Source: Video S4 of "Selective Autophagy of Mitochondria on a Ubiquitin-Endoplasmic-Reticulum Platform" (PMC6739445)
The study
The authors treat cultured mammalian cells with ivermectin, a drug that induces removal of mitochondria by autophagy (mitophagy), and use knockouts, inhibitors and imaging to study how the autophagy machinery and the mitophagy receptors are coordinated.

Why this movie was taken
It follows the mitophagy receptor optineurin (OPTN) live, alongside an autophagy protein and a mitochondrial marker. The cells are most likely HEK293 treated with ivermectin, as in the paper's other live imaging. Four stacked panels: three single channels and, at the bottom, the merge with a clock (probably min:s). Part A: GFP-ATG13 (green; ATG13 belongs to the ULK autophagy complex), mCherry-optineurin (red), CFP-MITO (shown blue). Part B: GFP-optineurin (green), CFP-LC3 (shown red; LC3 marks autophagosomal membrane), mCherry-MITO (shown blue). Optineurin therefore changes colour between parts. The first frame reads 00:00 (part A) and the last 21:48 (part B); the clock probably restarts between them. Widefield imaging; frame interval not stated for this movie. Scale bar 1.5 µm in part B.

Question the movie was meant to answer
Where and when does optineurin appear relative to mitochondria, ATG13 and LC3, and how does each signal behave over time?

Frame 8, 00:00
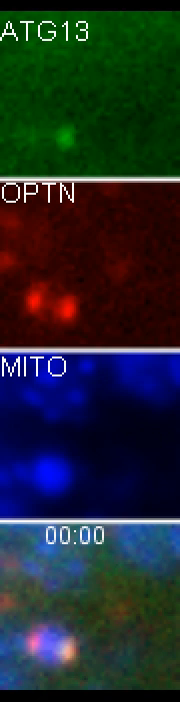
This cell is sorting damaged mitochondria for destruction, and here it has already marked one. Ivermectin is known to fragment mitochondria and coat them with ubiquitin. Optineurin binds that ubiquitin and also LC3, so it can link the cargo to the growing autophagosomal membrane. ATG13 belongs to the ULK complex (with ULK1/2, FIP200 and ATG101), which starts building that membrane, and it usually stays at a site only briefly, while the autophagosome forms. The experiment asks whether optineurin arrives before, with or after this machinery, and how long each remains.

The targeted mitochondrion is a compact, rounded body, consistent with a fragment cut from the network, while less bright mitochondria lie nearby. Optineurin is concentrated in two spots at its opposite ends rather than spread over its surface, although widefield blur could make a thin ring or cap look like spots. ATG13 forms one clear focus, coinciding with only one of the two optineurin spots. Optineurin can therefore sit on a mitochondrion without detectable ATG13, which fits receptor-first recruitment. However, ATG13 may already have come and gone from the other end, and one frame cannot separate these. Autophagosome formation has probably begun at the double-positive site.

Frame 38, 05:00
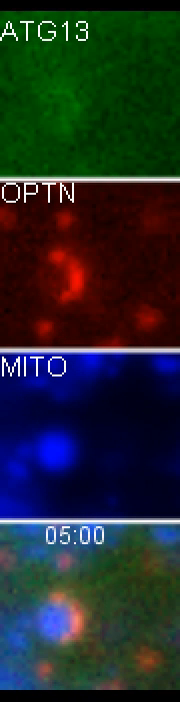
Optineurin is staying on the mitochondrion while ATG13 comes and goes. ATG13's first focus is lost by 00:30, an arc lies along optineurin's arc from about 01:30 to 02:00, and a faint, broken ring follows at 02:30. ATG13 is almost undetectable from 03:20 to 04:10, returns between 04:20 and 04:40, then falls to a weak haze by 05:00. Optineurin is clear at 00:30 and strong at 03:50 while ATG13 is missing, so focus drift cannot explain all of these gaps. Repeated ATG13 visits are known from other ivermectin-induced mitophagy, where each is proposed to coat part of the surface (PMC8143212).

Optineurin forms partial rings along roughly half of the mitochondrion's edge, so the earlier two spots were probably parts of a curved, patchy coat seen edge-on. The arc changes sides within 10–20 s. ATG13 often lies on the same side, but at 04:30 it is clearest opposite optineurin's brightest part. The mitochondrion may be tumbling, or the coat may be rearranging; in Parkin mitophagy optineurin forms fluid, sheet-like condensates (PMC11574277). Optineurin is probably anchored by ubiquitin. The mitochondrion keeps its size and brightness, so there is no sign yet of degradation; without LC3, engulfment cannot be judged.

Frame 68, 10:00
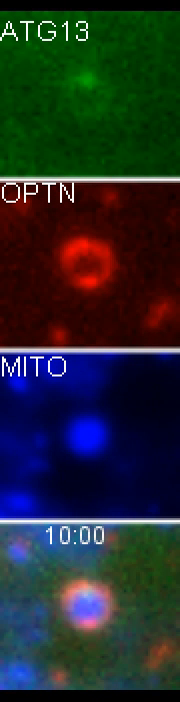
Optineurin's coat now extends around the whole visible edge of the mitochondrion, and its total signal there has roughly doubled since 05:00, so the coat is growing rather than only turning into view. It goes from an arc on half the edge to a cup at 07:30 and a faint closed ring by about 08:00. It is still thicker on one side at 09:40 and closed at 10:00. Disc-like views at 06:30 and 09:10 show that tilt or focus still varies. Optineurin may be spreading over ubiquitinated surface, or gathering on growing membrane, where LC3-family proteins recruit extra optineurin in Parkin mitophagy (PMC6345886).

ATG13 makes a strong visit from 05:20 to 06:00, when it spreads over much of the profile. It forms a brief focus at 06:50, is nearly gone by 07:50, makes a bright focus at 08:30 and another from 09:40 to 10:00. Optineurin is strong at 07:30–07:50 while ATG13 is faint, which again supports repeated recruitment over focus drift. At 08:10–08:20 ATG13 lies away from the thickest part of optineurin's coat, so the two do not simply follow each other. The latest focus suggests that autophagosome formation is still under way. The mitochondrion shifts away from its neighbours but keeps its signal, so degradation is not yet visible.

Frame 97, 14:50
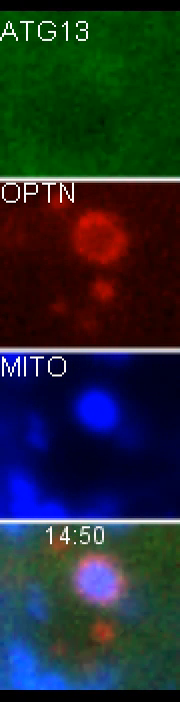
ATG13 makes its broadest visit so far and then leaves, while optineurin stays wrapped around the mitochondrion. ATG13's focus is gone at 10:50, returns as a small focus at 11:20 and a bright patch on one side at 11:50, and covers the whole profile from 12:10 to 12:40. It falls to a faint haze at 13:10 and is undetectable at 14:10 and 14:50. Optineurin's ring is still strong and sharp at 13:10 and 14:00, so ATG13's loss is unlikely to be just focus drift. The ULK complex probably spread along the coat during another round of membrane building, then was released, perhaps because that membrane was complete. LC3 would be needed to test this.

Optineurin's ring remains closed throughout, favouring a coat around most of the surface. It brightens as ATG13 returns, is strongest at about 12:00–12:20, when ATG13 is spreading, and has lost roughly a third of that strength by 14:50. Both proteins may be drawn to the same growing membrane. The later decline could be early receptor loss, although focus or bleaching may contribute. The mitochondrion keeps its marker, so breakdown has not visibly begun. Small optineurin spots nearby lack clear mitochondrial and ATG13 signal; their identity is uncertain.

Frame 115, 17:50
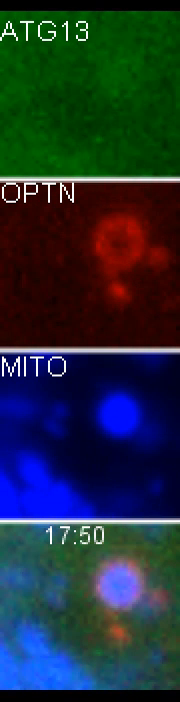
The mitochondrion has probably passed the stage that needs the ULK complex, and its optineurin coat persists but is fading. ATG13 forms no clear focus or ring from 14:50 to 17:50, apart from a possible speck at 16:40–16:50 where an optineurin body touches the ring. This extends its longest absence so far, while its diffuse signal persists, so a pool of the protein remains. Optineurin's ring stays closed for minutes without ATG13, so ATG13 at the site is not needed to hold it there; ubiquitin, and perhaps LC3, probably anchor it. However, the ring loses about another quarter of its brightness and ends near half of its 12:00–12:20 peak. The diffuse optineurin pool does not fall and bodies beside the ring remain bright, so bleaching or defocus alone is less likely than gradual loss of optineurin from the coat.

Small optineurin bodies meet the ring between 15:20 and 17:00, and two lie beside it by 17:20. They could be ubiquitin-positive fragments or small autophagic structures that touch or pass the mitochondrion; fusion or budding cannot be resolved. The mitochondrion stays round and strongly labelled, with no visible breakdown, although its saturated signal could hide a modest loss. Whether its membrane has sealed remains unknown.

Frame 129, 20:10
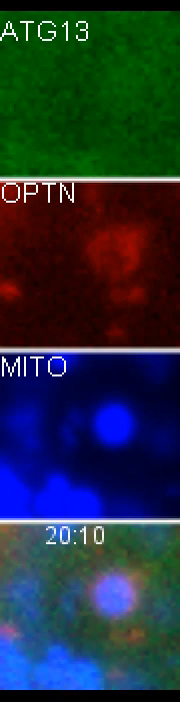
The mitochondrion remains in its late, ATG13-free stage, and optineurin's coat continues to weaken. ATG13 has formed no clear focus or ring since about 14:00, several times longer than its earlier gaps, so the rounds of ULK recruitment have probably ended here. Optineurin still encircles the mitochondrion, but its ring drops further, to roughly 40% of its peak around 12:00–12:20, and looks faint and patchy by 20:10. Because this continues a decline lasting more than seven minutes, it is more than a brief dip. Receptor loss after engulfment is a plausible cause, perhaps through removal of ubiquitin or release from the membrane. The ring also becomes less crisp after 19:00, when nearby bodies weaken too, so defocus or bleaching may add to the last part.

Small optineurin bodies stay mobile around the mitochondrion. Bright patches sit on and beside the ring at 18:40–18:50, then are gone by 19:00, with separate spots nearby afterwards. This favours brief contacts over stable incorporation, but individual bodies cannot be followed with confidence. The mitochondrion keeps its size and marker, so the cell shows no visible breakdown of its cargo yet.

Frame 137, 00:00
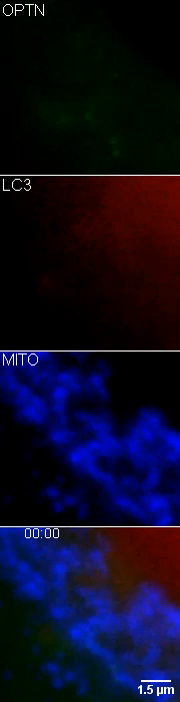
This is a different cell on a restarted clock, seen before most of its optineurin or LC3 has gathered on mitochondria. Its mitochondria form a crowded band of short, knotted pieces, with a few small rounded bodies apart from it, consistent with ivermectin-induced fragmentation, although the earlier state is not shown. Optineurin is mostly diffuse, with a few faint spots on or next to mitochondria in the band. These may be early ubiquitin-rich patches, but none yet forms a coat like the one in the first cell.

LC3 is also mainly diffuse and shows no clear ring or cup, so no autophagosome is evident. It is strongest in a mitochondria-free region where optineurin is dim, probably the nucleus, where LC3 is known to accumulate. A very weak LC3 spot near the separate fragments is too faint to interpret.

The first cell's mitochondrion was still intact when last seen, so its sealing and degradation remain unresolved. This recording can test whether optineurin precedes LC3.

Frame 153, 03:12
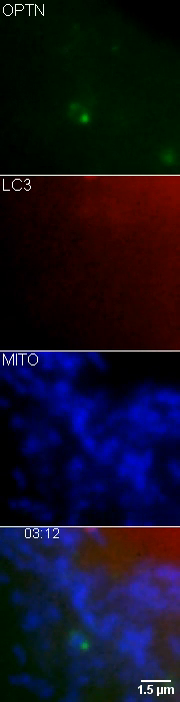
Optineurin is gathering at a site on the edge of the mitochondrial band, with no detectable LC3 there yet. A faint haze and spot persist to 02:12 and a two-part patch is visible at 02:36. A bright focus then appears within about 12 s, at 02:48, and by 03:12 it sits beside a weaker, curved patch, on or against a dimly labelled mitochondrial fragment. This is probably the beginning of a coat, with optineurin binding ubiquitin and clustering. The diffuse optineurin signal rises and the mitochondria blur by about 01:12, then both stay steady, so a focus change does not explain the later, local gain.

LC3 does form small spots elsewhere, including one that lingers near the edge of the view from 00:36 to 01:24, and a body beyond the band's margin carries both proteins at 02:24. This cell can therefore make LC3-positive structures, but pairings with optineurin do not last. At the main site, receptor-before-LC3 order is favoured, although weak LC3 could be hidden in the diffuse pool. Mitochondria rearrange within the band, with no visible clearance.

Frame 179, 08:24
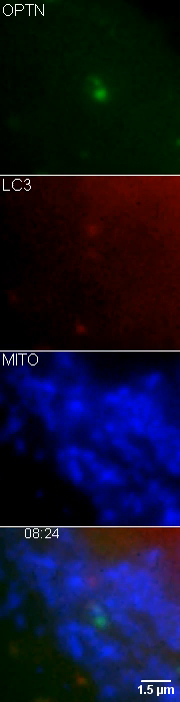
Optineurin has held its place on the mitochondrial fragment for more than five minutes, and LC3 is now beginning to join it. A bright optineurin focus and a weaker, curved patch persist throughout, merging at times, so the receptor cluster is stable but has not become the closed coat seen in the first cell. LC3 shows no enrichment there through 06:48. A trace is possible at 07:12, and from 07:36 a faint LC3 patch recurs in successive frames against optineurin's weaker side, about 0.8 µm from its brightest focus. It is dim but stays in the same place, which supports receptor-first order, with a lag of nearly five minutes, and suggests that LC3-bearing membrane starts on one part of the coat.

Elsewhere, an LC3 spot passes close to the cluster at 04:36 without staying, and a body near the band's margin carries both proteins from about 06:00 to 07:24. By 08:24 a brighter LC3 spot without clear optineurin lies about 1.4 µm from the main site. LC3 structures therefore form at several places in this cell, some possibly on non-mitochondrial cargo. The band reshapes around the main site, with no visible clearance of mitochondria.

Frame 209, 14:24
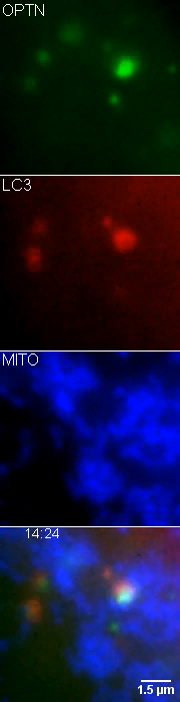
Autophagosomal membrane is now wrapping the optineurin-marked mitochondrion, which strengthens the receptor-first order. At 09:12 the separate LC3 spot, about 1.6 µm away at 08:36, closes on the LC3 patch at optineurin's weaker side and appears to join it, and LC3 there becomes definite. Membrane may therefore be added from a second site as well as growing in place; separate LC3 domains are known near other ivermectin-targeted mitochondria (PMC8143212). LC3 dips at 10:24, forms a small arc at 10:48 and two joined spots at 11:24, then a small ring by 12:24 that brightens by 13:24. LC3 largely avoids optineurin's brightest focus until 12:36, so bleed-through is unlikely to explain it. Early membrane probably grew along one part of the coat, and optineurin's own LC3 binding may then have helped zip the two together.

Optineurin changes alongside, from a focus with a side arm to a thick, nearly closed ring matching LC3's at 13:24. A small rounded mitochondrion lies within the rings at 12:24 and 13:24, identifying the cargo. Both signals look filled at 14:24, through tilt, defocus or compaction, so sealing is unproven.

Other optineurin bodies appear; some near the band's margin carry LC3 without clear mitochondrial signal, so their cargo remains uncertain.

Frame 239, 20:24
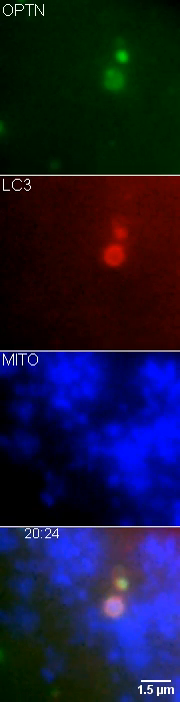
The autophagosomal membrane now probably encloses most or all of the marked mitochondrion, while other optineurin- and LC3-bearing structures interact with it. Matching rings of both proteins, with mitochondrial signal inside, are clear at 15:12, 15:36 and 19:24, so the filled look at 14:24 was probably tilt or defocus rather than compaction. A closed outline still cannot prove sealing.

At 15:12 optineurin on the ring drops sharply and a bright optineurin body appears beside it. This may be part of the dense cluster leaving the coat, or a body previously overlapping it. A similar body, carrying LC3 too, then stays mostly within about 2 µm of the ring through 20:24, repeatedly touching it and moving off. Between them, LC3 forms an arm at 15:36, a knob on the ring at 16:00–17:00 and a lobed cluster at 17:24. By 18:00 there is also an LC3-rich body with less optineurin. These may be small autophagosomes or ubiquitin-rich fragments; membrane continuity, fusion or budding is unresolved.

From 19:00 to 20:24 optineurin on the ring falls by roughly half, while LC3 is steady and the companion body stays bright. That favours receptor loss over simple focus drift, although optineurin was also low around 16:24 and recovered. The cargo keeps mitochondrial signal, with no visible breakdown.

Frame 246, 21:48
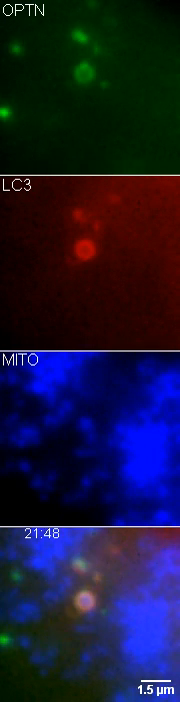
The autophagosomal membrane and optineurin coat now move with their mitochondrial cargo as one unit, so the mitochondrion is probably fully wrapped. LC3 keeps a closed ring, about 1.2 µm across, through most of the interval, and by 21:36 and 21:48 a small, rounded mitochondrion lies inside it, clear of the crowded band. Optineurin's ring is visible again as a thin circle, but it is no brighter than at 20:24 and only about half as strong as at 19:00, while LC3 changes little. The dimming has therefore persisted, which supports partial receptor loss after wrapping, although optineurin that remains shows the loss is incomplete. Sealing remains unproven, and the cargo still carries its marker, so breakdown is not visible.

The companion body, rich in optineurin with variable LC3, stays within about 2 µm of the ring and lies apart from it at 21:48. It could be a tethered or neighbouring autophagic structure. Optineurin bodies farther away lack clear LC3, so they may be earlier sites.

Across the two cells, optineurin gathers before detectable LC3, outlasts ATG13's repeated visits, and then weakens while the mitochondrial marker remains. The relative timing of ATG13 and LC3 on one mitochondrion was not recorded.

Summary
Damaged mitochondria are cleared when optineurin binds their ubiquitin, the ULK complex (including ATG13) starts membrane formation, and an LC3-bearing membrane wraps the cargo. That scheme is known from other work; the movie shows parts of it in two cells.

In the first cell, a rounded mitochondrion already carried optineurin at 00:00, with ATG13 at one of two spots. Optineurin's arc grew into a closed ring between about 08:00 and 10:00. ATG13 came and went several times, spread across the whole profile at 12:10–12:40, and formed no clear focus or ring from about 14:00 to 20:10. Optineurin was strongest at about 12:00–12:20, then faded to roughly 40% of that level, but still encircled the mitochondrion.

In the second cell, on a restarted clock, an optineurin focus appeared on a mitochondrial fragment at 02:48. Faint LC3 recurred there from 07:36, became definite at 09:12 as a second LC3 spot joined, and formed a small ring by 12:24. Matching optineurin and LC3 rings surrounded the mitochondrion at 13:24, 15:12, 19:24 and 21:48. Optineurin on the ring halved after 19:00 while LC3 stayed steady. Both mitochondria kept their marker, so the movie shows probable wrapping, but neither proven sealing nor degradation.

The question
The movie answers partly. Optineurin forms patches, then rings, around the mitochondrion's edge. It precedes detectable LC3 by nearly five minutes (02:48 against 07:36, second cell) and clear LC3 by more than six (09:12), then shares LC3's ring through 21:48. This order is fairly clear, although weak early LC3 could hide in the diffuse pool.

ATG13 overlaps optineurin only intermittently (for example 00:00, 01:40, 05:50 and 12:30), and sometimes lies away from the thickest part of its coat (08:10–08:20). It is absent by 14:10, while optineurin persists and slowly fades. Which arrived first is unresolved, because both were present at 00:00. ATG13 and LC3 were never imaged together in this movie, and each sequence follows one main mitochondrion, so how general the timings are remains unknown.

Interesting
1. ATG13 visits one mitochondrion repeatedly before a long absence. I am confident of the repeats, since optineurin stayed bright during several gaps. In other ivermectin-induced mitophagy, each visit is proposed to coat part of the surface until LC3 membrane covers it all (PMC8143212). Fast 3D imaging of ATG13, optineurin and LC3 together would test whether the last visit marks completion.

2. LC3 first appears against optineurin's weaker side and largely avoids its brightest focus until 12:36, while a separate LC3 spot joins at 09:12. Receptor density alone may not set where membrane starts; a nearby ER contact might. I have low to moderate confidence from one site. Super-resolution imaging with an ER marker, and optineurin mutants unable to bind LC3 or ubiquitin, could test it.

3. Optineurin fades late in both cells: over more than seven minutes in the first, and after 19:00 in the second while LC3 holds. Receptor may be released once the cargo is wrapped. I am moderately confident, because diffuse optineurin (first cell) and LC3 (second cell) did not fall in parallel; bleaching and focus may contribute. Imaging ubiquitin with optineurin, and blocking deubiquitinases, could test it.

4. A small body carrying optineurin and LC3 appears beside the second mitochondrion at 15:12, and a similar one stays nearby to 21:48, touching and leaving. I am fairly sure of the proximity, but not of docking, fusion or budding. Correlative electron microscopy would identify it.

